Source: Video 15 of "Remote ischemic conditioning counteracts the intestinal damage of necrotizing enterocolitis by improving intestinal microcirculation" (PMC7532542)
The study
The authors induce necrotizing enterocolitis (NEC) in newborn mice from postnatal day 5 to 9 with hyperosmolar formula, hypoxia and lipopolysaccharide. They test remote ischemic conditioning (RIC: four cycles of 5 min tourniquet occlusion and 5 min reperfusion of a hind limb), and use drugs to ask which signals it may depend on.

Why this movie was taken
It belongs to a pair filming the submucosa of the ileum in NEC pups given RIC plus inhibitors of the enzymes that make hydrogen sulfide, a gas that widens vessels. By its order this one should be Stage 1 RIC (begun on day 5, repeated 48 h later); its full caption was not available. Live two-photon imaging of an anaesthetised pup on day 9, 910 nm excitation, 20x water objective. Single panel, green only. Comparable movies used RosaGFP pups; the exact line here, and which cells carry the green signal, are not stated. Frame interval not given; 23 frames. Scale bar 50 µm.

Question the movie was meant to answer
What are the width of the submucosal vessels and the movement of blood through them under this treatment?

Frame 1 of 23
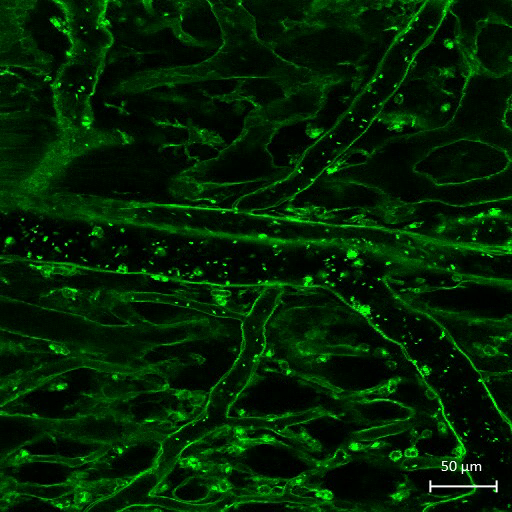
The submucosal vessels of the ileum distribute blood to the mucosa and collect it again. Arteriolar smooth muscle sets the resistance, and small changes in bore alter flow strongly. In NEC this supply is compromised. RIC may protect it through vasodilators, and blocking hydrogen sulfide synthesis tests whether this gas is needed to keep the vessels open and blood moving.

Here a broad trunk, roughly 35–40 µm across, runs beside a narrower vessel of about 15–20 µm. They are probably a venule and its companion arteriole, though identity should be checked against flow direction. A wide branch meets the trunk, slimmer branches join the pair on either side, and finer channels form a network around them; only some of these carry small bodies, so some may be lymphatics rather than blood vessels. The reporter outlines vessel walls and many cells, so endothelium probably contributes, but the labelled types are not established. Small bright bodies in the lumens are probably platelets, and larger rounded ones leukocytes, some lying against the wall. Red cells probably fill much of the dark space. Branched cells in the surrounding tissue resemble macrophages or fibroblasts.

The larger vessels are open and contain blood cells, with no obvious collapse in this plane. One frame cannot show whether that blood is moving, nor whether these widths are reduced without a comparison.

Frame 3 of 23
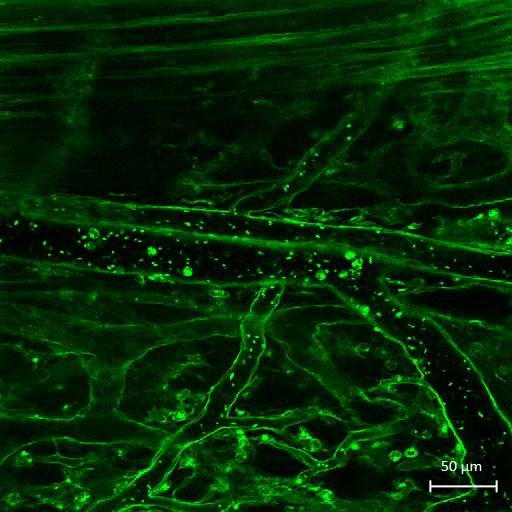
Blood is moving through the larger submucosal vessels. The small, probably platelet-like bodies are in new positions in each frame, both in the trunk and its narrower companion. Several larger round cells, probably leukocytes, can instead be followed within the trunk. They advance only about 4–8 µm away from the wide branch's junction, while others at that junction and on the branch wall hardly move. Slow rolling, crawling or adhesion would explain this lag and would fit endothelial activation in NEC, though label alone does not prove cell type. The drift also fits the branch draining into the trunk as a venule.

Trunk, companion and wide branch keep their bores, so no constriction is evident. The branches on one side fade as parallel fibres, probably muscularis smooth muscle, enter the plane. The gut wall has shifted in depth, probably from motility or breathing, so this is not vessel closure. Without a frame interval, speed stays unknown.

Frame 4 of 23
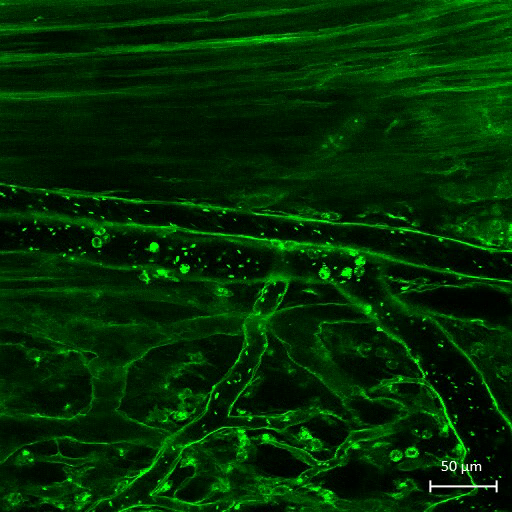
Platelet-like bodies keep streaming through both main vessels and the slim branch, rearranging completely between frames, while the larger probable leukocytes lag far behind. The group at the wide branch's mouth has shifted only about 2 µm, matching local tissue movement, so these cells are probably adherent or nearly so. Farther along the trunk two bright cells differ. One moves away from the junction against the tissue shift, a net advance of about 4 µm, while the other nearly keeps station with the tissue. Drift away from the junction therefore continues, but unevenly, as expected of cells whose contacts with the endothelium make and break. It fits flow in the trunk away from the junction, without proving it.

Muscle fibres now cover more of the upper branches as the imaging plane shifts again. A faint band spans the trunk where the slim branch meets it, suggesting that this branch crosses the probable venule to join the companion arteriole, a common submucosal arrangement. The trunk measures about 33–36 µm and the companion 19–20 µm before the crossing, so neither visibly constricts.

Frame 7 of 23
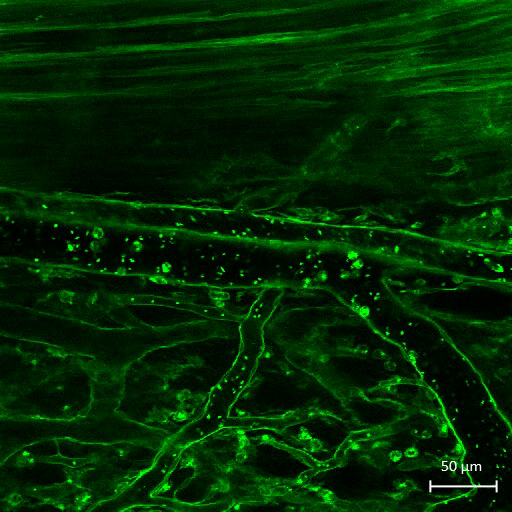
Some of the probable leukocytes keep moving along the trunk, while their neighbours stay anchored. The plane alternates between two depths, probably with breathing or motility. Comparing matching depths, two bright cells in the trunk advance about 5–8 µm every two frames away from the wide branch, while the cells at its mouth shift by no more than about 1 µm. These moving cells are probably rolling or crawling, whereas those at the branch mouth and a group farther along the trunk hold position, as adherent cells would. Small bodies still rearrange fully, so blood passes them freely.

At this depth the wide branch opens into the trunk, supporting a venular confluence. The trunk wall looks unbroken where the slim branch meets it and the band is gone, consistent with that branch crossing in another plane. Farther along, the trunk measures about 37 µm against 33 µm at the same site in frame 4, probably because it is cut nearer its midline. The companion stays near 19–20 µm before the crossing, so there is no evidence of dilation or constriction.

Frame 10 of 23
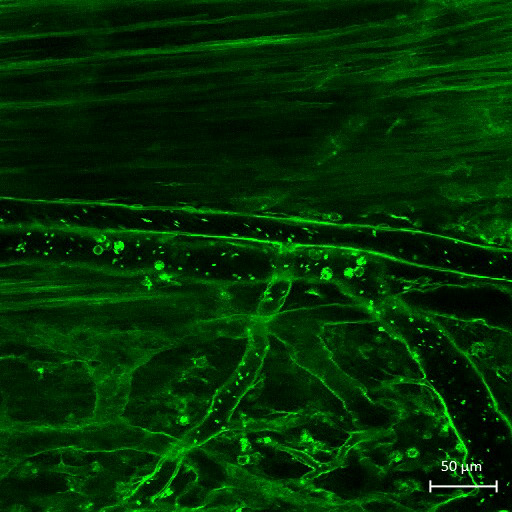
Blood still perfuses both main vessels, and the slim branch now looks connected to the companion. At this depth the branch continues as a band across the trunk to the companion's wall, strengthening the crossing interpretation. If the companion is an arteriole, the branch should carry blood away from it, though its direction is not resolved. Bodies in the companion appear as slanted streaks, while those in the trunk are mostly shorter and upright, which probably reflects faster arteriolar flow, since moving cells are sheared during scanning.

Two bright probable leukocytes in the trunk advance about 5 and 7 µm away from the junction between frames 8 and 10. A neighbouring ring-shaped cell and the cluster near the junction stay put, so slow movement coexists with firm adhesion.

The slim branch's pinch recurs where a broad, faint channel overlaps it and relaxes in intervening frames, so depth explains it better than spasm. That angular channel carries no obvious platelet-like bodies, so it is possibly a lymphatic. The trunk's apparent narrowing also follows depth, and the companion remains about 18 µm wide before the crossing.

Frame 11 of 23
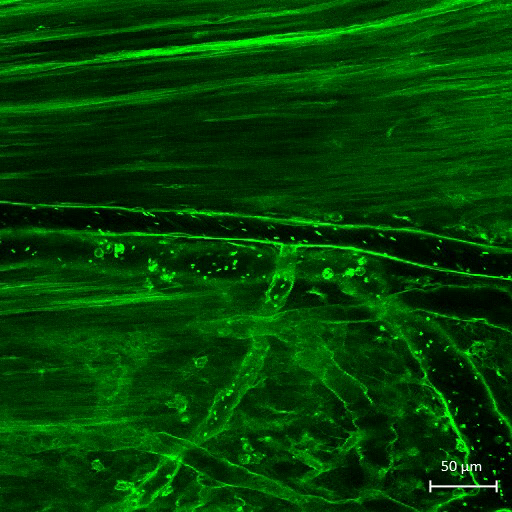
Blood keeps streaming through both main vessels, and crawling along the trunk now looks stop-and-go. One probable leukocyte advances about 5 µm away from the junction while the cluster beside it stays within 1–2 µm. The bright cell that had been advancing now holds beside the ring-shaped cell, and the two shift together by about 2 µm, as the local tissue does. Intermittent arrest would fit adhesive contacts forming and breaking on activated endothelium, although a single interval cannot distinguish a pause from firm adhesion. The cells at the junction also stay put.

The plane has moved toward the muscle, so its fibres brighten and the trunk is cut near its wall, leaving a smaller, hazy-edged lumen. The slim branch's band across the trunk sharpens at this level, which suggests it crosses on the muscle-facing side to reach the companion. The companion stays near 18 µm by the crossing; its slight narrowing farther along coincides with tissue displacement, so constriction is not established.

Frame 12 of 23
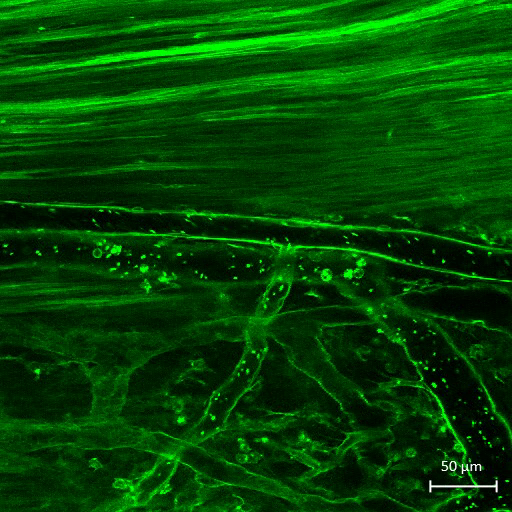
Blood keeps perfusing the submucosa, and one probable leukocyte goes on creeping along the trunk. It advances about 5–6 µm away from the wide branch's junction, while the cluster it is leaving, the ring-shaped cell with its neighbour, and the cells at the junction all stay within about 2 µm. A second advance by the same cell makes crawling or slow rolling more likely than tissue drift, while the others behave as if adherent.

The muscle coat has come further into the plane beyond the companion, yet the trunk's lumen looks clearer, so the gut wall has tilted rather than shifted as a whole. The clearer lumen is therefore an effect of depth, not dilation.

The slim branch's small bodies have rearranged on both sides of the overlapping channel, so the overlap does not seem to block its flow. That channel now extends into wide, angular arms lacking obvious blood bodies, which strengthens the lymphatic interpretation without proving it. The companion holds near 17–18 µm before the crossing.

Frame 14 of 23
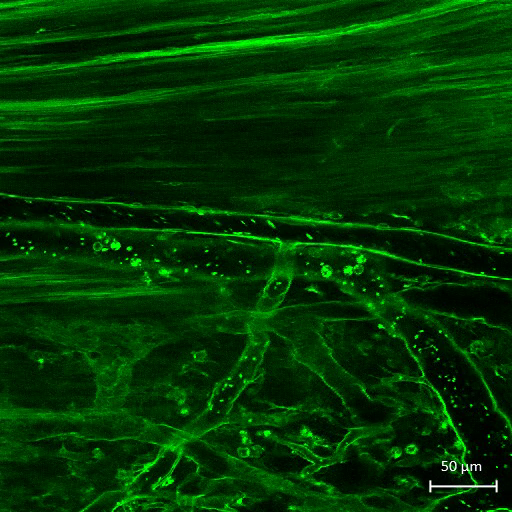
The same probable leukocyte keeps creeping along the trunk, but more slowly. It advances about 3–4 µm in each of these two frames, against 5–6 µm earlier, and closes on the ring-shaped cell and its bright neighbour, which do not move along the vessel. The cells behind it and at the wide branch's junction shift only with the tissue. Progress at a varying pace, with no full stop here, fits a cell held to endothelium by changing adhesive contacts; whether it rolls or crawls cannot be told without the frame interval.

Blood passes these cells freely, since the small bodies rearrange completely in both main vessels and remain slanted streaks in the companion. The slim branch's lumen again seems to close where the broad channels overlap it, yet bodies still rearrange between those points, so changing depth explains this better than constriction.

The companion now measures about 16–17 µm before the crossing, against 17–18 µm in frame 12 and 19–20 µm early in the movie, while farther along it stays above 20 µm. This could be a slight arteriolar constriction along one stretch, or an off-centre cut as the wall tilts; flow continues either way.

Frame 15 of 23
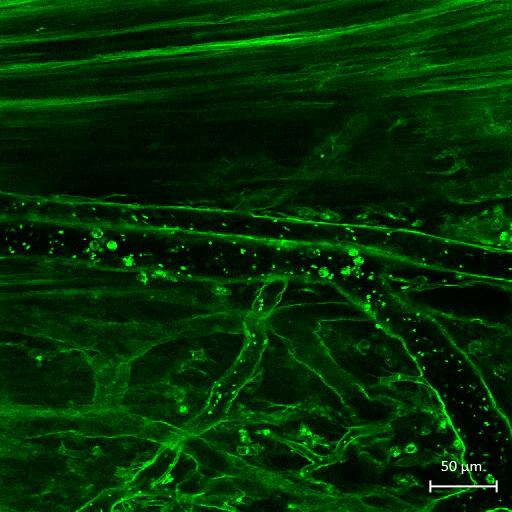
The same probable leukocyte is still creeping along the trunk at its slower pace. It moves about 5–6 µm away from the wide branch's junction, but the ring-shaped cell and its bright neighbour also shift 2–3 µm, probably with the tissue, so its own advance is only about 3 µm. A second ring-shaped cell, seen beside the first at this depth earlier in the movie, comes back into view, so it has been brought into focus rather than newly captured.

The plane has moved away from the muscle, revealing a fuller trunk lumen. The slim branch now ends as a loop at the trunk's edge, without its crossing band, further supporting passage over the trunk's muscle-facing side.

Blood still perfuses both vessels. Many bodies in the companion look shorter than the earlier streaks, perhaps from pulsatile flow or a slower layer nearer the wall, so streak length is a weak guide to its speed. The companion measures about 18 µm before the crossing, over 1 µm more than in frame 14, so at least part of its narrowing there came from the depth of the cut.

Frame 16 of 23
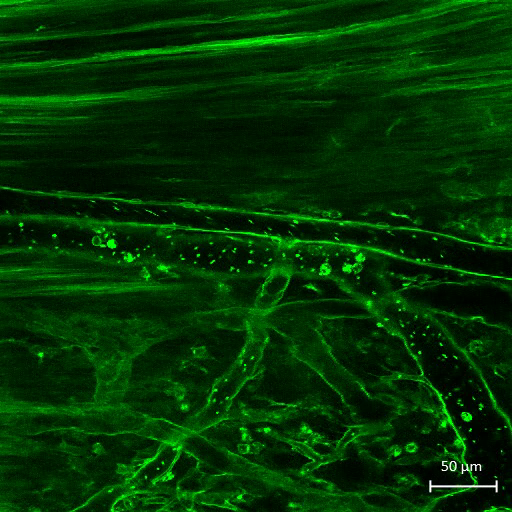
Blood in the two main vessels probably runs in opposite directions, as expected of an arteriole beside a venule. Small bodies in the companion again form slanted streaks, one nearly 10 µm long, whereas several in the trunk lean slightly the opposite way. Because line scanning skews moving bodies along their travel, the opposed slants suggest counterflow, and the steeper shear in the companion suggests that its blood moves several times faster.

A large round cell, probably a leukocyte, now lies free in the wide branch's lumen. A similar cell lay about 50 µm farther from the trunk in frame 15. If they are the same cell, the wide branch drains toward the trunk.

The creeping probable leukocyte has paused. Its distance from the bright cell ahead hardly changes, and both shift with the surrounding tissue, as do the cells at the junction. The second ring-shaped cell is reduced to fragments as the slim branch's crossing band returns, so changing focus explains it better than detachment.

The companion is about 17 µm wide before the crossing, so flow continues without marked constriction.

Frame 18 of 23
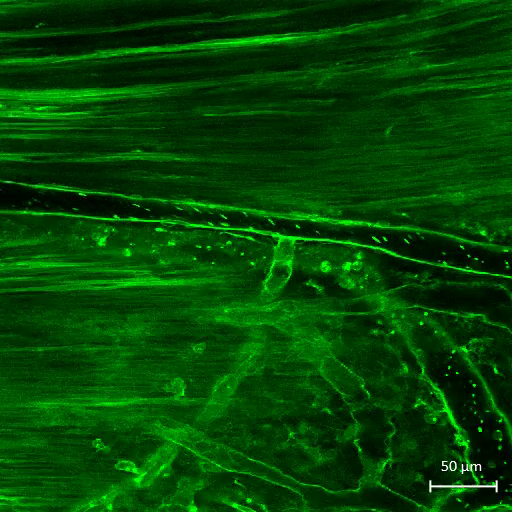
The two main vessels stay perfused, and the wide branch probably drains into the trunk. The large round cell free in its lumen is gone from its place a frame later, while a similar one appears almost 60 µm nearer the trunk. With the similar cell seen in frame 15, this makes three positions in order along the branch at 50–60 µm per frame. They are probably one leukocyte carried by flow, as expected in a venule, although identity is not proven.

Among the slow probable leukocytes, the bright cell beside the ring-shaped cell moves again, shifting about 7 µm toward and past it over these two frames, while the creeping one behind stays paused and those at the junction hold. Movement thus passes from one cell to the other, so each stops and starts on its own.

The plane then swings toward the muscle and grazes the trunk's near wall, so its hazy lumen is not closure. At this level the slim branch meets the companion's wall after passing over the trunk, supporting the muscle-side crossing. The angular channels also stay free of evident blood bodies, still fitting lymphatics. The companion, full of uniformly slanted streaks, measures only about 15–16 µm before the crossing, as expected if it too is cut nearer its edge; constriction is not established.

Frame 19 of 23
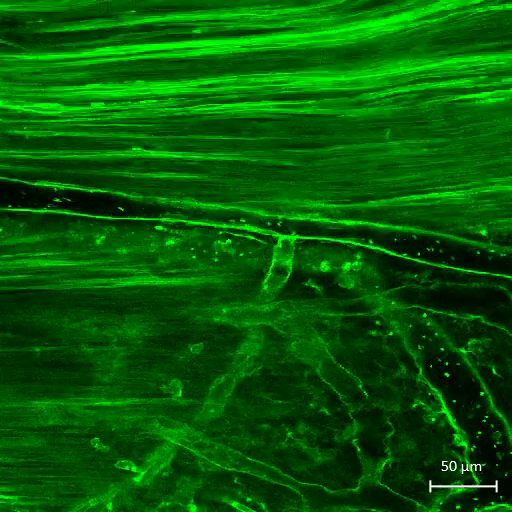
The muscle coat has moved locally into the imaging plane, perhaps through breathing or a small contraction of the gut wall. Its fibres brighten beside the companion, while the slim branch and angular channels hardly change, so the tissue has tilted more than it has shifted as a whole.

The companion still carries blood, its small bodies having rearranged completely. Fewer are visible just before the crossing, where one wall looks hazy and the clear lumen shrinks by a few micrometres. The vessel keeps its bore farther along on both sides, so a grazing section is likelier than constriction, although one frame cannot exclude a brief local narrowing.

The probable leukocytes near the wide branch's junction hold position, and those farther along the trunk move no more than nearby tissue cells. An irregular bright body now lies in the trunk near the crossing, possibly a leukocyte or platelet clump. In the wide branch, a ring-shaped cell near the wall stays within about 1 µm while small bodies rearrange around it, as an adherent leukocyte would.

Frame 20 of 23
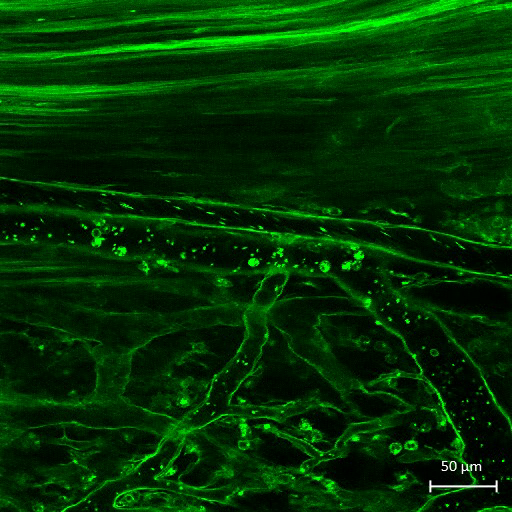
The companion vessel keeps its flow and regains its bore, so the extra narrowing at frame 19 was a grazing section rather than a constriction. Its lumen again measures about 17 µm near the crossing, and slanted streaks of moving small bodies run through that stretch. The muscle fibres beside it fade at the same time, as expected if the wall has settled back and the plane now lies deeper in the submucosa.

The trunk carries many short, rearranged bodies past large, probable leukocytes. Those at the wide branch's mouth remain within a few micrometres, so they still look adherent. A bright round cell and a loose cluster now sit in the trunk near the slim branch. They could be arriving leukocytes and a platelet clump, or cells hidden at the shallower level. The irregular body from frame 19 is no longer recognisable, through flow or depth. In the wide branch, the ring-shaped cell that held near the wall has left its place, and a similar one lies free nearly 80 µm closer to the trunk; this could be release into the stream, or a different cell at the new depth.

Small bodies also appear in the slim branch, but the angular channels still show none, again fitting lymphatics.

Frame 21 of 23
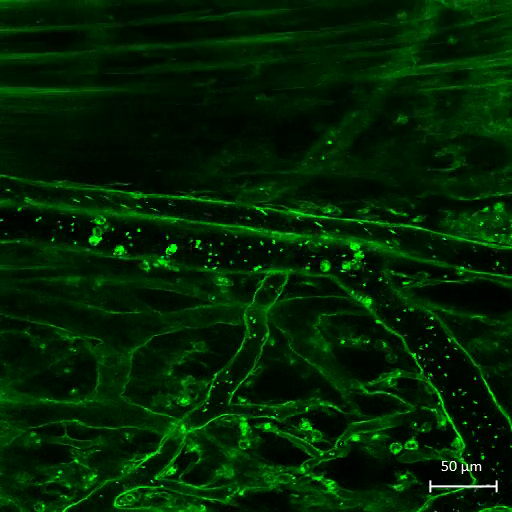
Flow in the trunk probably runs away from the wide branch's junction, and some larger cells travel with it. The bright round cell and the loose cluster seen near the slim branch are gone from there, and a similar pair now lies about 60 µm farther along, in the same order and at nearly the same spacing. If they are the same bodies, they were carried along rather than uncovered by the depth change I considered at frame 20. This supports the trunk as a venule draining the wide branch, though one interval cannot prove identity.

That pace is about twenty times the 2–3 µm per frame averaged by the creeping probable leukocytes. The ratio needs no frame interval, and it favours slow rolling with pauses over crawling: crawling is usually measured in micrometres per minute (PMC5666844), which would make the trunk's flow almost stagnant. Lipopolysaccharide, part of this NEC model, slowed rolling to about 7 µm/s and raised firm adhesion in mouse mesenteric veins (PMC3919751). The ring-shaped cell group and the cells at the junction hold position, so probable adhesion persists beside free transport.

The muscle fibres fade as the plane deepens, and a faint branch with a few small bodies reappears beyond the companion, probably a blood vessel. The companion still carries slanted streaks and stays near 17 µm.

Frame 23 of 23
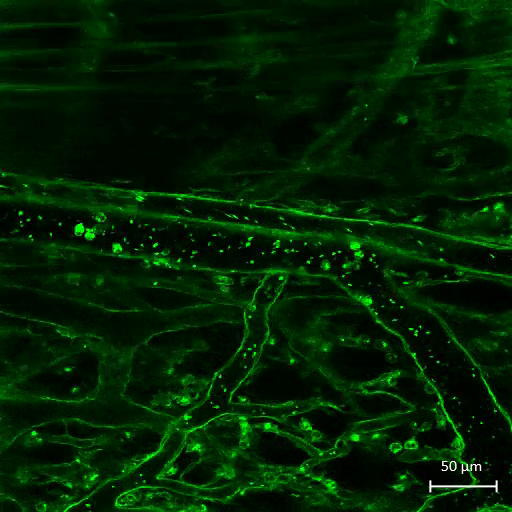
A freely carried probable leukocyte appears to have been caught in the trunk. The bright round cell followed at frame 21 is gone from its place, but at frame 22 the slow cell beside the ring-shaped group has become a wide body, clearly two touching cells, about 62 µm downstream, just where the carried cell would be at its earlier pace. By frame 23 the two have separated and lie only about 5–14 µm farther along, so the newcomer did not travel on with the stream. Contact with an already attached cell could slow a passing leukocyte, or the endothelium there may be especially adhesive; identity across one frame is not proven. The other creeping cell and the remaining ring-shaped cell stay within about 3 µm, so tissue drift cannot explain this. Cells at the junction reappear in place as depth returns and are probably still adherent. The loose cluster is no longer recognisable.

Small bodies in the trunk, companion and slim branch keep rearranging, and the slim branch stays open where it seemed pinched. The companion ends near 17 µm before the crossing, about 2–3 µm narrower than in frames 2–9 at both depths. A slight lasting constriction or a changed angle of cut could explain this, and hydrogen sulfide's role requires comparison with uninhibited RIC and untreated NEC.

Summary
Submucosal arterioles feed the ileal mucosa and venules drain it; arteriolar bore sets much of the resistance. Here a probable venule (trunk) received a wide branch and ran beside a probable arteriole (companion). Blood perfused both vessels throughout: small, probably platelet-like bodies rearranged between frames. Larger cells carried in the stream apparently moved 50–60 µm per frame, toward the trunk in the wide branch (frames 15–17) and away from the junction in the trunk (frames 20–21).

Other large cells, probably leukocytes, lagged about twentyfold. Those at the wide branch's mouth held position. Two farther along crept roughly 50–60 µm over 19–21 frames, averaging 2.5–3 µm per frame, with faster spells, slower spells and pauses that came at different times in each. At frame 22 a carried cell probably met one of them and was held up, since by frame 23 the pair lay only 5–14 µm farther on. This suggests firm adhesion mixed with slow rolling.

Muscle fibres entered and left the plane as the gut wall moved, so the trunk's apparent narrowing, most marked at frame 19, reflects depth. Just before the crossing of the slim branch, the companion went from 19–20 µm (frames 2–9) to about 17 µm (frames 20–23). Frame interval is unknown.

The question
The movie answers this partly. At comparable depths the trunk was about 33–40 µm wide. The companion was 17–20 µm before the crossing and 20–25 µm farther along. Its fall of 2–3 µm before the crossing appears in both shallow and deep planes, so it may be a slight constriction, but a changed angle of cut is not excluded. Neither vessel closed. Flow probably ran from the wide branch into the trunk, with counterflow in the companion. Bodies there were sheared by about 0.65 µm per scan line, almost all one way, against under 0.1 µm the other way in the trunk, so companion flow was probably several times faster.

Absolute speed cannot be calculated without the frame interval. In single frames of the matching movies, probable arterioles measured about 39 µm (breastfed), 30 µm (NEC) and 34 µm (NEC with Stage 1 RIC), all wider than this companion. These may be vessels of different order, so the difference is suggestive only. Whether hydrogen sulfide is needed for RIC requires vessels matched by order across groups.

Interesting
Probable leukocytes arrest and creep in the trunk while smaller bodies stream past (frames 2–23), and one passing cell was probably caught beside an attached one (frames 21–23). This could reflect endothelial activation in NEC, perhaps increased by loss of hydrogen sulfide: in mesenteric venules, inhibiting one of its synthesizing enzymes increased leukocyte adherence (PMC3648378). Confidence is high for slow movement, moderate for cell type and capture. Label neutrophils and monocytes, block selectins or integrins, film faster, and compare groups with and without inhibitors.

Broad angular channels lack evident blood bodies and cross the slim branch (frames 10–19). They may be lymphatics, which would drain oedema fluid in NEC. Confidence is low to moderate. Test with LYVE-1 or PROX1 labelling and an injected plasma dye, which should initially fill only blood vessels.

The slim branch probably crosses the muscle-facing side of the trunk to join the companion (frames 10, 14 and 19). Close contact could let venular signals, or compression during gut movement, affect arteriolar supply. Confidence is moderate for the crossing, and its function is a guess. Test with fast depth stacks, smooth-muscle labelling, line scans and local venular stimulation.

